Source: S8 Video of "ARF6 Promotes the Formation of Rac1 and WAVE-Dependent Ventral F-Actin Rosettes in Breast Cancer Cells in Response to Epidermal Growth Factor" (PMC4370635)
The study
The authors ask how the small GTP-binding proteins ARF6 and Rac1, and epidermal growth factor signalling, affect actin organisation in MDA-MB-231 human breast cancer cells, using mutant proteins, siRNA silencing and live imaging.

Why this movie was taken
It examines cells given a constitutively active Rac1. MDA-MB-231 cells were transiently transfected with GFP-tagged Rac1G12V (green, shows where the active mutant Rac1 is) and DsRed-cortactin (red, an F-actin-binding protein used to follow actin-rich structures); overlap looks yellow. Cells sit on unlabelled cross-linked gelatin and were imaged by spinning-disk confocal microscopy with a 60x objective. There is one main view; the inset at top right magnifies the boxed region. One frame every 3 s, 61 frames, printed clock 0 to 180 s. Scale bar 10 µm (main view). No untransfected or wild-type Rac1 control is shown in this file.

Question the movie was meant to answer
In cells expressing constitutively active Rac1, how are cortactin and Rac1G12V distributed, does either distribution change over time, and how do the two relate to each other?

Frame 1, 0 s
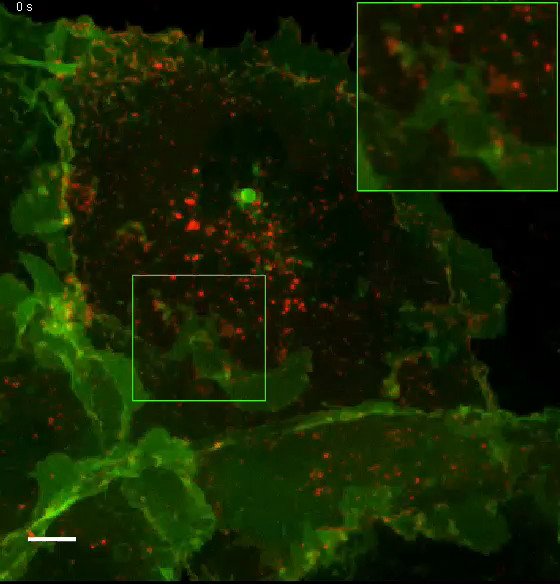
These are MDA-MB-231 breast cancer cells carrying Rac1 stuck in its active state. Rac1 normally cycles, with exchange factors loading GTP and GAPs triggering its hydrolysis. The G12V mutation blocks that off-switch, so the protein, lipid-anchored to membrane, can signal continuously. Active Rac1 is known to drive the WAVE complex and Arp2/3 to build branched actin, which pushes out lamellipodia and ruffles; cortactin binds and stabilises those branches. The movie asks whether permanently active Rac1 fixes cortactin in place or leaves it free to reorganise.

At the start the cells are broadly spread and touching, and Rac1G12V marks their surfaces, strongest along cell-cell borders and in wide, scalloped sheets that resemble lamellipodia or ruffles. Some of that brightness may come from folded or overlapping membranes rather than recruitment. Cortactin has three main pools: discrete puncta in the central cytoplasm with little Rac1G12V, possibly endosome-associated actin; a mesh of short curled strands behind the upper margin; and patches at margins and contacts where the two proteins overlap. Many Rac1-rich sheets contain little cortactin, so active Rac1 alone does not predict where cortactin gathers. In the boxed region, inside the large cell's outline, irregular Rac1G12V patches carry small cortactin spots. They could be ruffles on the upper surface or actin structures on the lower surface against the gelatin, where this cell line builds cortactin rosettes under an ARF6 mutant; one optical plane cannot tell. One frame cannot show which structures are dynamic.

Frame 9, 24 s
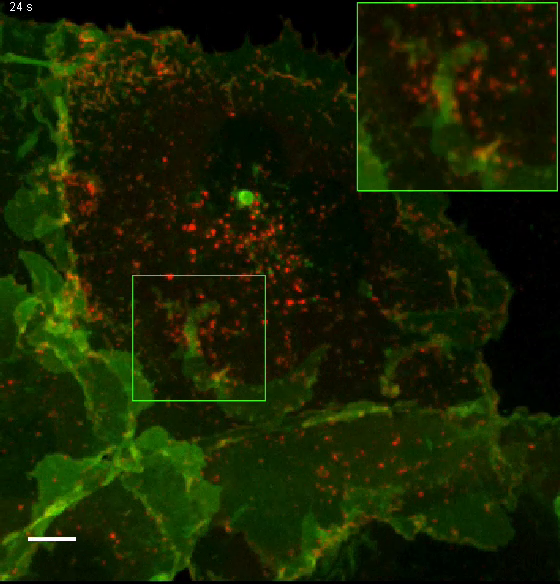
The active Rac1 mutant has not frozen the cell surface: its membrane folds reshape within seconds, and cortactin rearranges with them. In the boxed region, the broad, faint Rac1G12V patch draws together into a narrower, brighter curved band by 24 s, as a membrane sheet would if it folded, on either the upper or the lower surface. From about 9 s, more cortactin puncta appear along both flanks of this fold, and a stronger cortactin patch overlaps Rac1G12V at its lower end. That fits branched actin assembling at the fold's edges and base, though puncta moving into the focal plane could contribute.

Other membrane remodels too: a small arc-shaped fold nearby fades, and the flap beside the box begins to narrow to a point. The large cell's upper free margin is already drawing back, by roughly 1-3 µm, leaving thin spikes. The cell-cell borders and central cortactin cluster persist, although individual puncta shift. GTP-locked Rac1 therefore still permits rapid turnover in where these proteins sit, probably because actin assembly, disassembly and membrane movement continue downstream.

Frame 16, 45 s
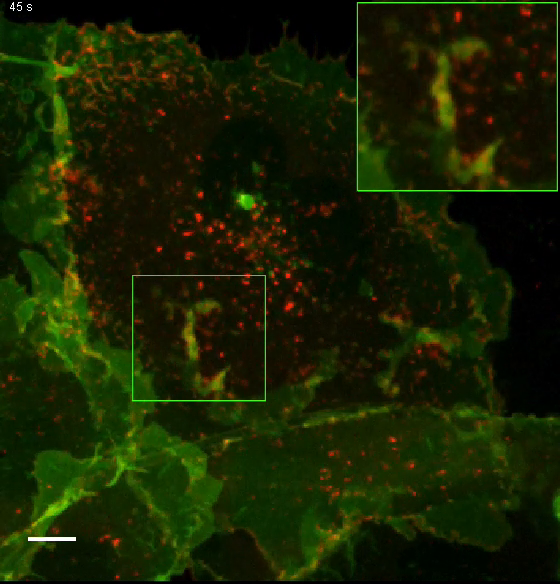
Cortactin now joins the Rac1G12V-rich fold itself instead of mainly flanking it. In the boxed region the fold keeps tightening into a narrow ridge, and from about 30 s cortactin overlaps Rac1G12V along most of its length. The patch at its lower end sharpens into a similarly double-labelled crest. Meanwhile, the cortactin puncta beside the ridge thin out. Branched actin has probably built up within the fold, with cortactin binding there from the cytosol. The flanking puncta may have dispersed, merged into it or left the focal plane; the frames cannot separate these.

The same condensation happens elsewhere: near the free margin, a broad Rac1G12V sheet narrows into a crossed fold by about 36 s and strengthens by 45 s, with a cortactin patch along its flank. Two separate sites thus go from a diffuse Rac1G12V sheet to a bright fold with cortactin close by, within about half a minute. The ring-like cortactin patch by the left cell-cell border disperses, while that border and the central puncta population persist. Overlap is thus local and transient, probably tied to a fold's stage, even though this Rac1 stays active.

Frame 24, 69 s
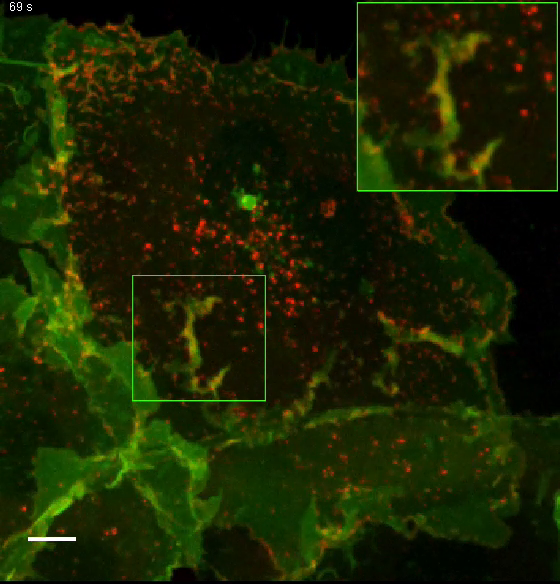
The boxed fold has moved from rapid formation into a slower, maintained phase. From 45 to 69 s it stays in place while its ridge narrows, its upper arm lengthens and its base links to the lower crest. Rac1G12V and cortactin stay together along most of it, and few cortactin puncta remain beside the ridge. An actin-rich fold holding its place this long probably still turns over its filaments, with new branches replacing lost ones, though the frames show only net distribution.

Other folds follow a similar course. The one near the free margin consolidates into a long double-labelled band as the cortactin patch beside it fades, and the flap near the lower border becomes a narrower fold, richer in cortactin. This strengthens the idea that overlap rises as Rac1-rich sheets condense.

In contrast, a neighbouring cell's scalloped Rac1G12V sheet, poor in cortactin, draws back or folds, so locked-on Rac1 does not guarantee sustained protrusion. A compact cortactin cluster about 3 µm across, with little Rac1G12V, also becomes prominent in the large cell from about 51 s. It could be actin around an internal compartment or a small podosome-like cluster against the substrate.

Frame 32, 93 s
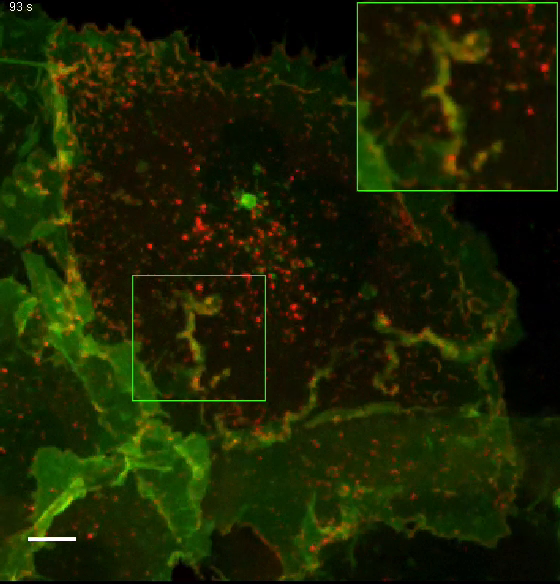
The boxed fold is now remodelling piece by piece, one part dismantling while another curls. Its lower crest shrinks from about 78 s, separates from the base, and by 93 s is reduced to small fragments, losing Rac1G12V and cortactin together. GTP hydrolysis should not be needed for this loss; the membrane fold probably flattens as its branched actin disassembles, though it may partly leave the focal plane. The main ridge holds its place but thins and kinks, with a short side branch, and cortactin is enriched at its lower end. Beside that base a broad, faint Rac1G12V patch is visible by about 90 s. The upper arm rounds into a small double-labelled loop by 90 s, possibly a curling ruffle, an early macropinocytic cup if it lies on the upper surface, or a curved actin band on the lower surface; no closure or uptake is visible.

Other folds are at different stages: the one near the lower border becomes a continuous winding ribbon, while the free-margin fold persists and bends. The compact cytoplasmic cortactin cluster noted at 69 s opens into a small ring from about 78 s and is almost gone by 93 s, so it was short-lived, whereas the central puncta population persists.

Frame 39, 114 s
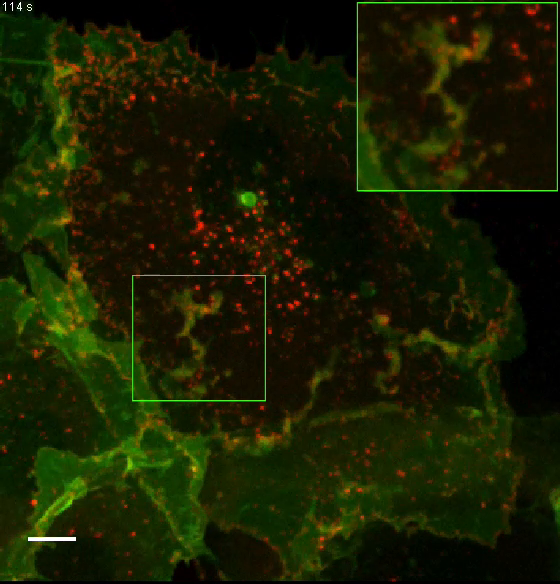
The boxed fold is loosening and being rebuilt rather than completing a cup. The small loop on its upper arm fills in by about 96-99 s, then opens into a forked, broader fold by 114 s. No separate ring or vesicle is left behind. That argues against completed uptake, but not against a cup, since other cells need Rac1 to switch off before a cup closes (PMC8042924). The ridge below dims, bends and thins to a narrow link while Rac1G12V and cortactin remain together, and its cortactin-rich lower end breaks up. Beside that base the broad, faint Rac1G12V patch brightens along its upper side and from about 108 s hollows into a partial ring, with cortactin puncta in and around it by 114 s. It may be a new structure starting, or the old one flattening out.

The free-margin fold also comes apart, its inner tip separating as a double-labelled spot, whereas the ribbon near the lower border stays continuous and gathers cortactin at its kinks. Rac1G12V signal dips across the whole field at this time, so only part of its fading is local. The central cortactin puncta remain bright, however, and cortactin falls in the ridge too, so branched actin probably disassembles there while Rac1 stays active.

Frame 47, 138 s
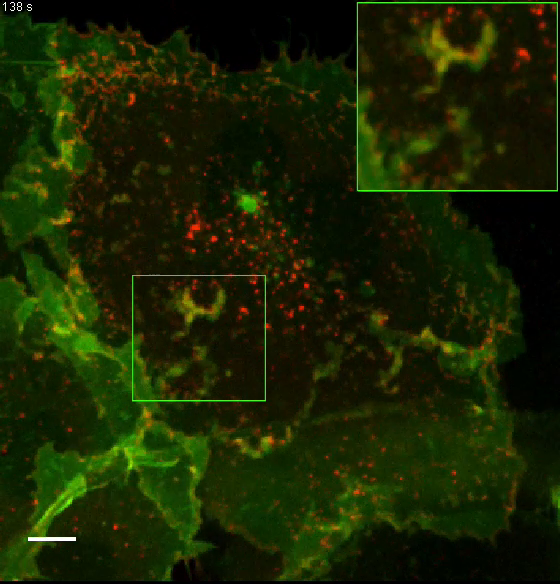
The boxed fold has split into two parts with opposite fates. The ridge joining them thins and breaks at about 120 s. Above the break, the forked fold condenses into an open, cup-like curve, with Rac1G12V and cortactin strengthening together from about 123 s and staying together to 138 s. Branched actin has probably reassembled along this crest. It again resembles an early macropinocytic cup held open, but a curling ruffle or a curved actin band on the lower surface explains it equally well.

Below the break, the faint Rac1G12V patch forms an incomplete ring around cortactin puncta, then fragments as the puncta fade. It has not condensed into a ridge as the original fold did; whether it is flattening or reorganising is still open.

Near the free margin, the detached double-labelled spot is again linked to its fold, while a broader Rac1G12V-rich, cortactin-poor flap appears alongside. The Rac1G12V band along the contact with the lower neighbour, fading since the first minute, has lost most of its contrast along much of its length, while the left border stays marked. Neighbouring sites thus build and dismantle at once, suggesting local control downstream of, or alongside, the locked-on Rac1.

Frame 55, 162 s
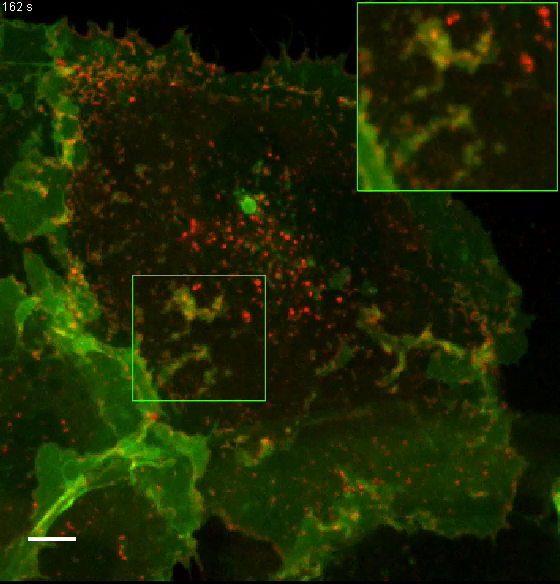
The two halves of the boxed fold have swapped roles: the lower remnant rebuilds while the upper curve relaxes. Below the break, scattered Rac1G12V fragments link into an incomplete ring by about 147-153 s. One side then condenses into an oblique ridge by 159-162 s, with cortactin along it, while the opposite side stays in pieces. The fragmenting patch was therefore able to re-form a ridge, probably through renewed branched-actin assembly on membrane already rich in Rac1G12V.

The upper curve never closes. From about 150 s one arm broadens while the other shortens and dims, both still double-labelled, so the curve is relaxing. Failure to close does not by itself exclude a cup, because in other cells closure needs Rac1 to switch off (PMC8042924), which this mutant cannot readily do.

Near the free margin, the folds join into a continuous branched ribbon carrying cortactin, while the adjoining cortactin-poor flap spreads and fades. Where this ribbon meets the margin, cortactin and Rac1G12V build up together into a compact patch. The ribbon near the lower border breaks up into a small curved remnant. Central cortactin puncta persist with little Rac1G12V, so the two proteins still remodel together mainly in condensed folds and at the margin.

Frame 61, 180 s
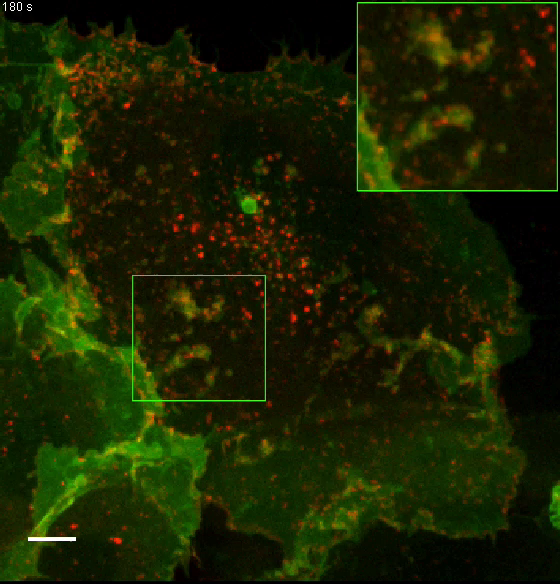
The rebuilt lower fold keeps maturing while the upper one slackens. From 162 s to about 177 s the oblique ridge thickens and curves over, with cortactin becoming more evident along it beside Rac1G12V. The fragments opposite gather into a short double-labelled arc, leaving an incomplete ring that is still open at 180 s. This second build-up at the same site supports renewed branched-actin assembly over simple flattening. The upper curve dims and its arms become patchier, both proteins weakening together.

Near the free margin, the branched ribbon bends around a rounded, Rac1G12V-rich, cortactin-poor membrane area, its inner end curls without visibly closing, and the double-labelled patch at the margin holds. Central cortactin puncta shift but remain, still mostly without Rac1G12V.

Over three minutes, then, constitutively active Rac1 coexists with folds that form, break up and re-form, and cortactin joins it mainly when they condense. Whether these are ruffles on the upper surface or rosette-like waves on the lower one, local actin turnover downstream probably sets this rhythm; without a control, the movie cannot show how the mutant alters it.

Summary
Rac1G12V cannot switch off efficiently by GTP hydrolysis, so it can keep signalling to WAVE and Arp2/3, which build the branched actin that cortactin binds. In these cells, Rac1G12V marks borders, sheets and folds. Cortactin lies partly with it and partly in central puncta with little Rac1G12V.

The membrane stays active. In the boxed region, a diffuse Rac1G12V patch at 0 s tightens by 24 s into a fold, which carries cortactin along most of its length by 30-45 s. The ridge holds until 69 s, then kinks, loses its lower crest by 93 s and breaks at about 120 s. Its upper part becomes an open cup-like curve by 138 s and slackens by 180 s without closing. Its lower remnant becomes a partial ring from about 108 s, fragments, and rebuilds from about 147 s. Folds near the free margin and lower border also condense from broad sheets and break up on their own schedules. They may be ruffles on the upper surface or rosette-like actin waves on the lower one; this cell line makes ventral cortactin rosettes under an ARF6 mutant, and one optical plane cannot decide. Local actin turnover downstream of, or alongside, Rac1 probably drives this cycle; neither actin turnover nor Rac1 activity was measured.

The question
The movie answers partly. It clearly shows where the proteins lie and that both redistribute within seconds to tens of seconds (boxed region at 0, 45, 93, 138 and 180 s). Their relation is partial and local: they overlap in condensed folds and some borders, and largely gain and lose signal together there (45, 138 and 180 s). Rac1G12V-rich sheets can lack cortactin, and central cortactin puncta mostly lack Rac1G12V throughout. Double labelling at this resolution does not show binding, thicker folds brighten both signals, and Rac1G12V signal dips by about a fifth across the whole field around 96-120 s. Recruitment order and causation remain open. Without wild-type Rac1 or untransfected cells, the effect of the mutation cannot be judged.

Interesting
1. The middle of the contact with the lower neighbour loses its Rac1G12V-rich band gradually: it fades in places from about 30-45 s, has lost around half its contrast by about 100 s and is nearly gone by 144 s, while the left border persists. The two cells overlap here, so the band is probably the folded edge of an overlapping sheet that flattens or withdraws, rather than a junction loosening. The dimming is clear, its cause uncertain. Test: z-stacks with membrane and cadherin markers.

2. The large cell's upper free margin draws back by about 3-5 µm, and up to 9 µm at one projection, mostly in the first 110 s, leaving spikes that may be retraction fibres. Its right margin advances by about 2-6 µm, more where a notch fills in. Constitutively active Rac1 may leave polarity intact, perhaps through local RhoA and myosin. I am fairly sure of the movement, not the mechanism. Test: kymographs, RhoA sensors and myosin inhibition.

3. A compact Rac1G12V body with little cortactin stays beside the probable nucleus throughout. It could be a recycling compartment, trapped membrane or an overexpression aggregate. Its presence is certain, its identity unknown. Test: Rab11, Golgi and lysosome markers, FRAP and lower expression.

